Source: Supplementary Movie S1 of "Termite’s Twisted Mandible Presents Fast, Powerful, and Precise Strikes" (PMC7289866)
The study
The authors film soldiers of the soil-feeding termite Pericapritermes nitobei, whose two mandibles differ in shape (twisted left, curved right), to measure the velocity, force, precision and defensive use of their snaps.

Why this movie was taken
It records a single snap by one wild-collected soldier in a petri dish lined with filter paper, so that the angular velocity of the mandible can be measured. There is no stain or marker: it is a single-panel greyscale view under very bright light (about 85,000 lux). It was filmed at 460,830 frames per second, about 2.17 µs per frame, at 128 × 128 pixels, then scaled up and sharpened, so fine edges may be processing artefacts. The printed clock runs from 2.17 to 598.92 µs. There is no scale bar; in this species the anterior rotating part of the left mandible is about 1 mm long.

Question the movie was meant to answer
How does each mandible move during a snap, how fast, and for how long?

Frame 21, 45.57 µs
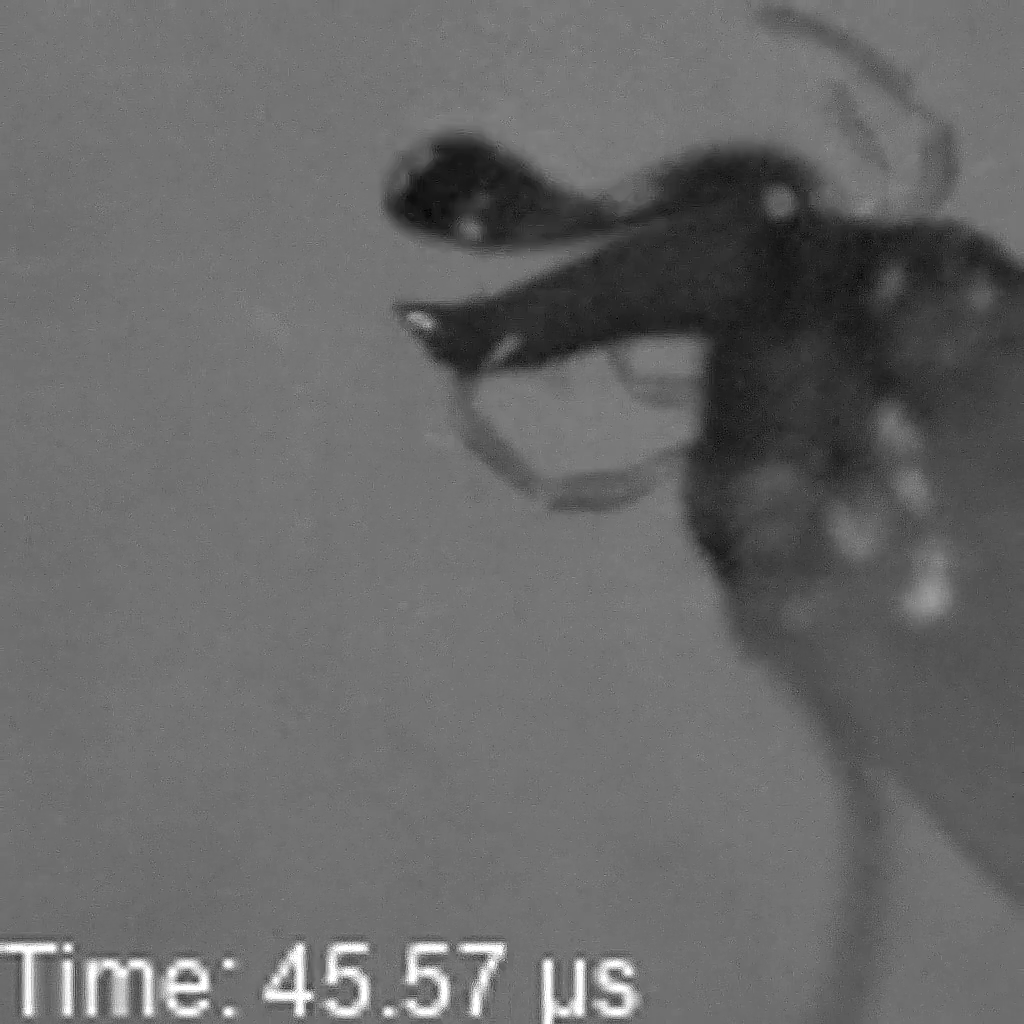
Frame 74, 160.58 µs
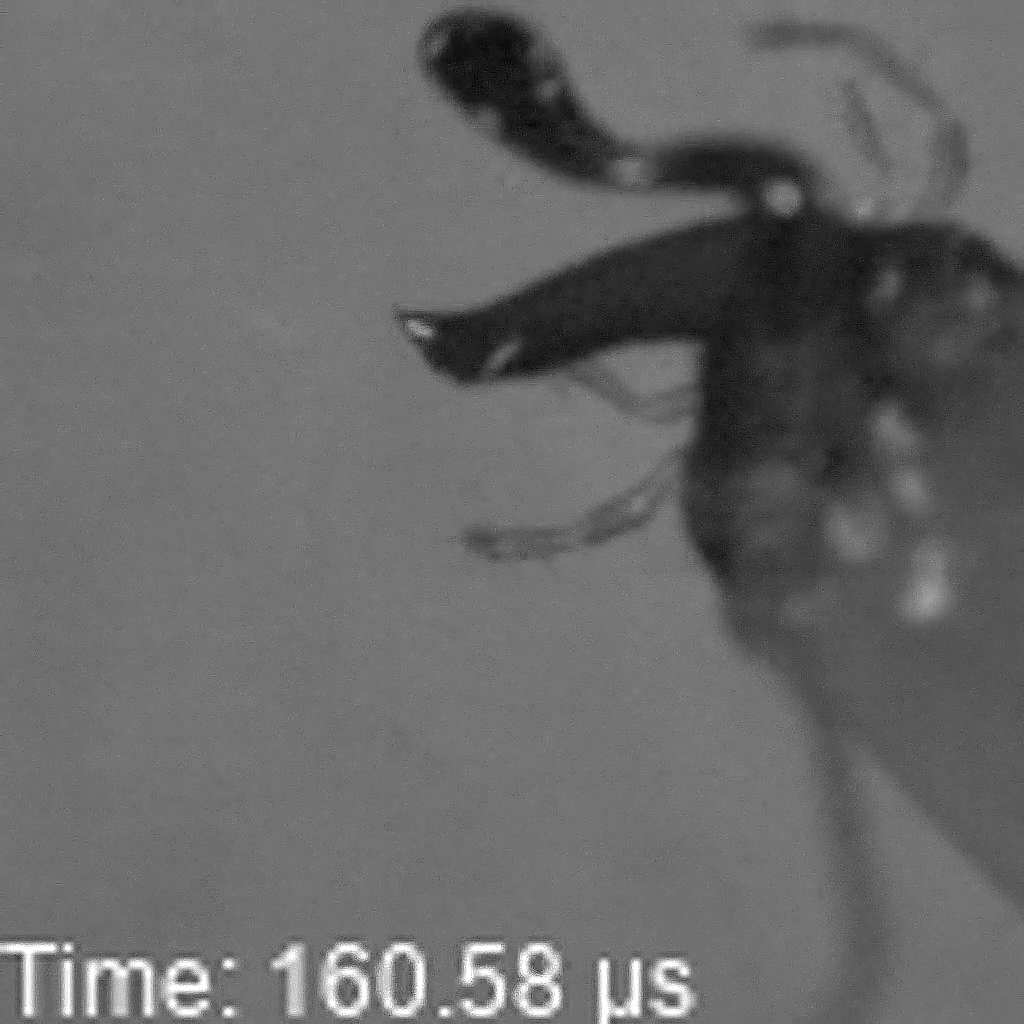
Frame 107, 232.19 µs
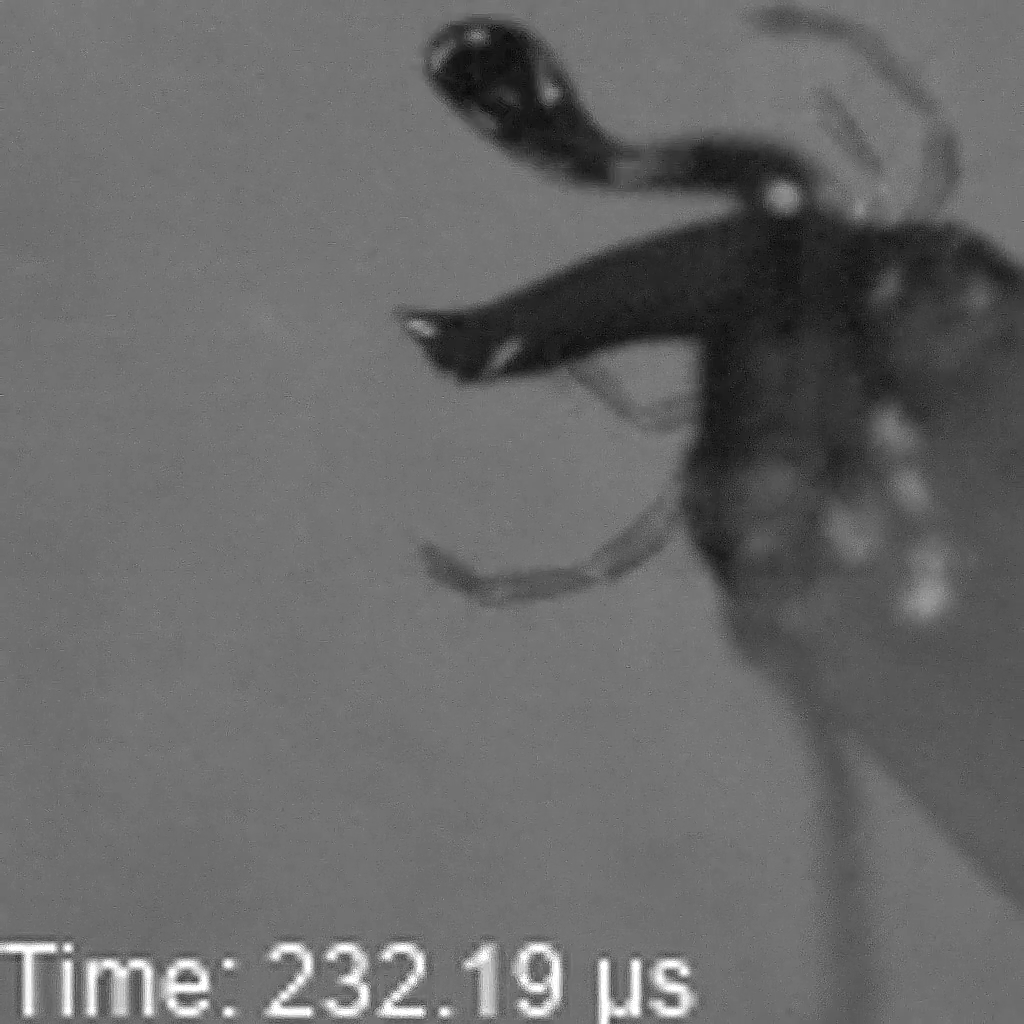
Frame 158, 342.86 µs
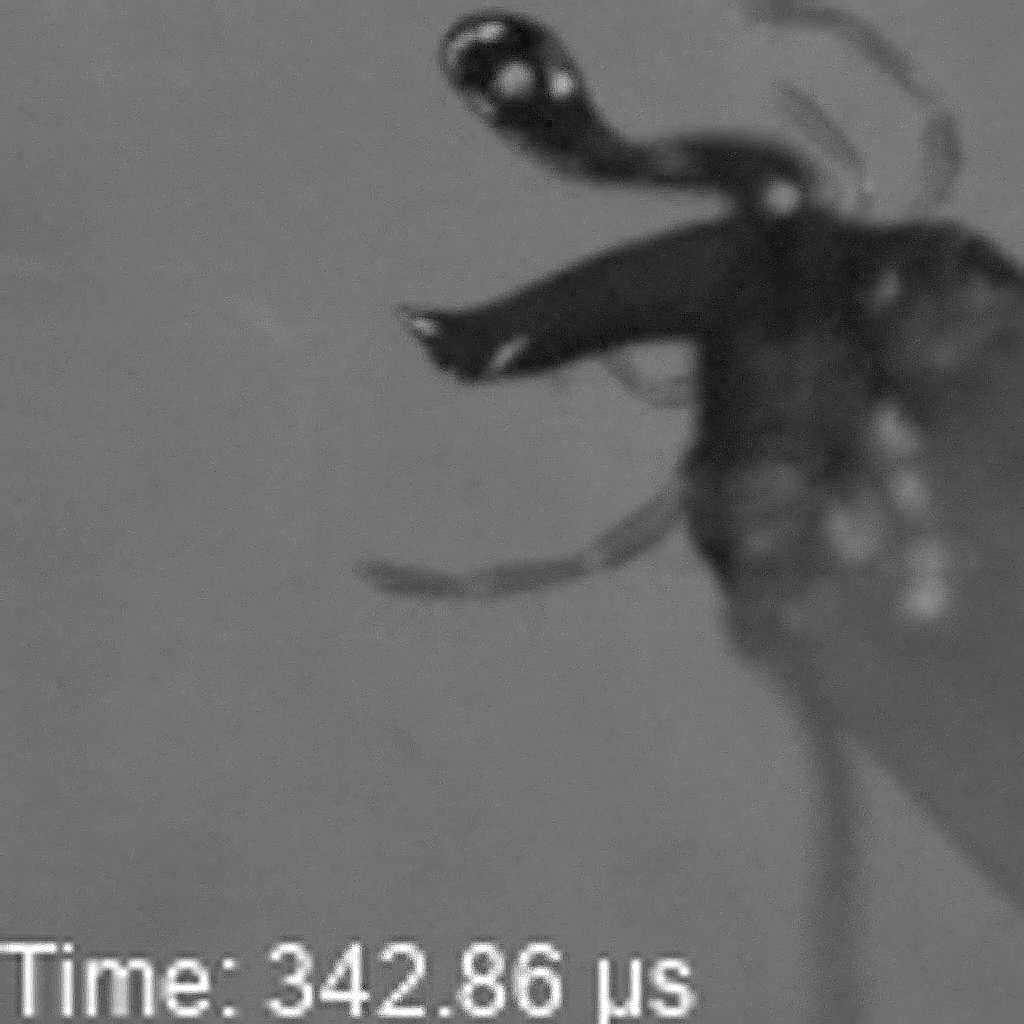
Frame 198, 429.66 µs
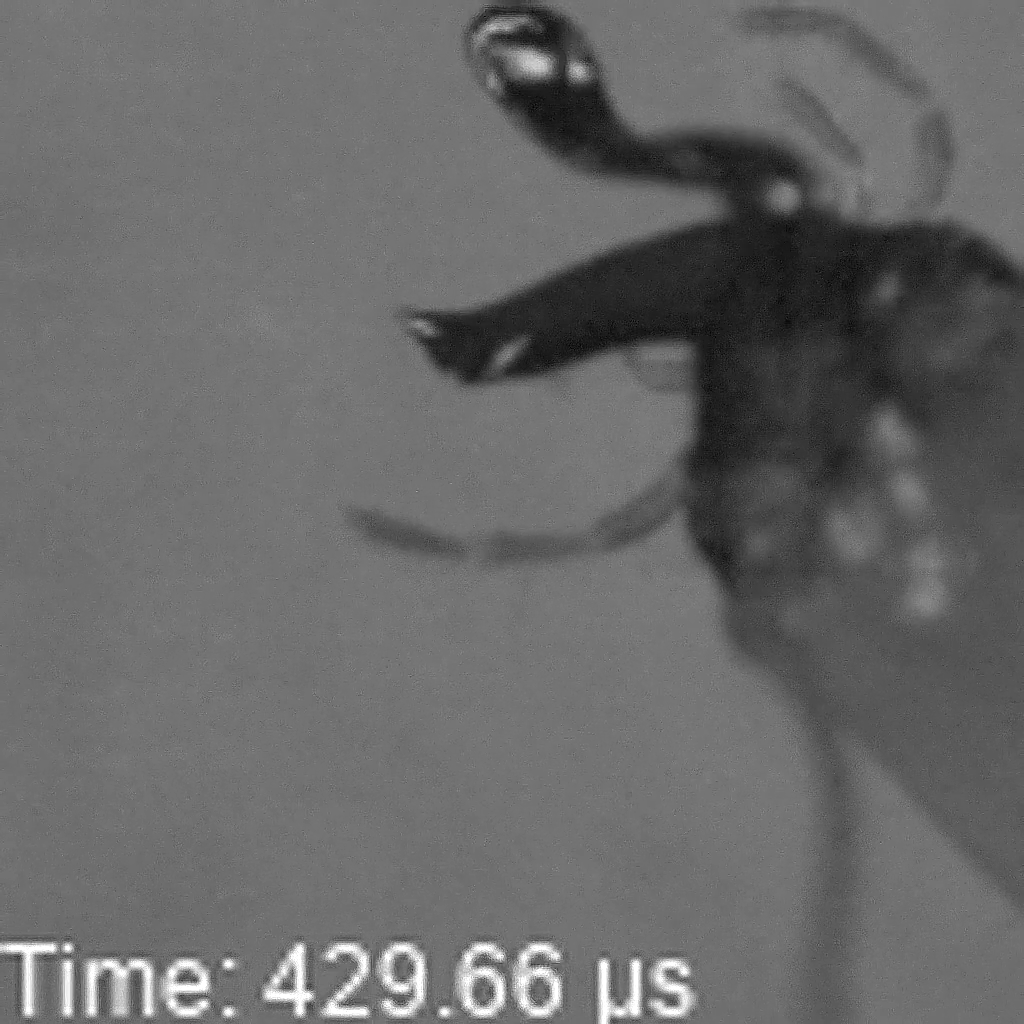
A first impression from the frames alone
The striker's apparent length pulses while its shaft angle is nearly still, suggesting out-of-plane bending. Near the first lull the front part looks long at frame 40, short and ball-ended at frame 48, and long again by frame 56, where the tip leaves view. Similar changes occur around frames 111, 118, 126 and 134 and between 197 and 205, although the shaft turns little. Roll about the long axis alone should not shorten the projection this much. The blade may be tipping toward or away from the camera, or curling more sharply at its bend. If it tips, the second vibration could be out-of-plane bending and planar angular velocities would understate the true tip speed.

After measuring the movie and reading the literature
Snapped termite jaw also swings in depth
In both filmed snaps, the termite soldier's released jaw repeatedly looks shorter and longer in a way best explained by its tip swinging toward or away from the camera, on top of the side-to-side ringing; no side view exists to prove it.

No side view exists, so motion in depth is inferred here from foreshortening and cannot be proved. With that limit, the first reader's observation stands.

A Pericapritermes soldier snaps by releasing a bent, twisted left mandible. In frames 42-51 of the main movie its shaft turns 2.3° while the pivot-to-tip distance goes 188, 143, 194 px and the club turns from long to nearly round and back. The resting mandible changes by 0.6 px in width. All 3 main-movie lulls show a shape change, but only the first has full length readings. In the others the tip leaves the frame and shaft width stands in for it; width follows length closely in 4 of 4 stretches where both are visible (r -0.82 to -0.98).

The second soldier keeps the whole blade in view. Tip distance swings 115-80 px and club length 82-47 px while club width stays 33.7 ± 0.3 px, as a tilting club would. So 2 of 2 ultrahigh-speed snaps show it; the third movie is too slow. Curling in the image should preserve length along the blade, and rolling about the shaft should preserve the component along it; both shrink in the main movie. The shaft's width change means roll probably accompanies the tilt.

One oblique hinge is unlikely. Length is poorly predicted by angle, and plots of length or width against angle trace open loops that reverse direction in both soldiers. In the main movie angle and width have different dominant frequencies, 27.4 and 21.3 kHz. Against this, one weak late cycle in S2 is single-valued, the S2 frequencies differ between tip distance (13.4 kHz) and club length (11.0 kHz), and its lull still turns 11°. The safe statement is more than one degree of freedom; named bending and twisting modes are untested.

For speed, a rigid-arm estimate gives depth speeds comparable to or above the in-image speeds in the lulls. That does not show that the published peak is too low: the paper multiplies angular velocity by a fixed arm length, which foreshortening would make too high and depth motion too low.

The paper plots only the first 21.7-43.4 µs and its text, Figs 1-3 and supplement, as read, do not discuss ringing or depth. The nearest opened paper shows ant mandibles pitch as well as yaw. What is left as new is the depth-like ringing after release in two termite snaps: a new case of a known kind.

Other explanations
Planar curl at the neck (0.05). For: the blade is S-shaped. Against: path length along the silhouette should hold but falls 24% (203 → 155 px), and the club itself rounds up at constant short axis.

Pure roll about the shaft's own axis (0.05 as sole cause). For: shaft width changes 17.8-40 px (frames 24-40), so roll takes part, and rolling a bent blade also moves the club in depth. Against: roll keeps the component along the shaft, which falls 188 → 143 px at near-constant shaft direction.

Single oblique hinge (0.08). For: it would foreshorten the blade; one late S2 cycle is single-valued. Against: open loops that reverse direction, and large length changes at almost fixed angle.

Single strongly nonlinear vibration (0.04). For: frequencies are fitted with linear decaying waves. Against: angle and width carry different dominant frequencies over the same frames (27.4 and 21.3 kHz).

Artefact of sharpening, focus, clipping or threshold (0.02). Against: steady resting mandible, threshold test, a second soldier with different exposure. Focus gave no independent support for depth: edge sharpness did not track length.

Whole-head pitching (0.02). Against: the resting mandible stays steady.

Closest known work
Nearest opened paper: PMC10577034 (Atta mandibles in 3D; opened by keyword). Same: insect mandibles are not simple hinges, pitch adds to yaw. It also reports that Sutton et al. 2022 saw out-of-plane movement as Odontomachus brunneus mandibles overlapped in rapid strikes (Sutton not found in the open set, not opened). Different: joint motion or mandible contact there; here, ringing of a bent elastic blade after release.

PMC7289866 (source, opened): same movies, planar rotation only.

PMC6304126 (Mystrium snap-jaw ant, opened by keyword): 3D morphology and finite-element bending; no hits for oscillation, vibration, twist or torsion.

PMC12079660 (cricket antenna damping; seen in search only).

What is left as new: foreshortening pulses with a different time course from the planar swing, in 2 of 2 termite snaps. Seid et al. 2008 (Termes panamensis) was not available. Searches: checks.

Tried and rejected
Two early segmentations leaked into the resting mandible and were discarded; a check is the cleaned one. The S2 shaft-width trace is unreliable because a neighbouring appendage touches the shaft; S2 conclusions use tip distance and club axes only. Edge sharpness did not track length, so focus gives no depth signal. Tip tracks in the lulls point in different directions (0.89, 0.46 in one; 0.99, -0.17 in the next), so no single twist axis was found. S2 club axes in frames 1-9 were rejected because the club merges with the rest of the blade. S2 frequencies disagree between measures. The reader's claim that planar speed understates true speed could not be confirmed for the published peak.

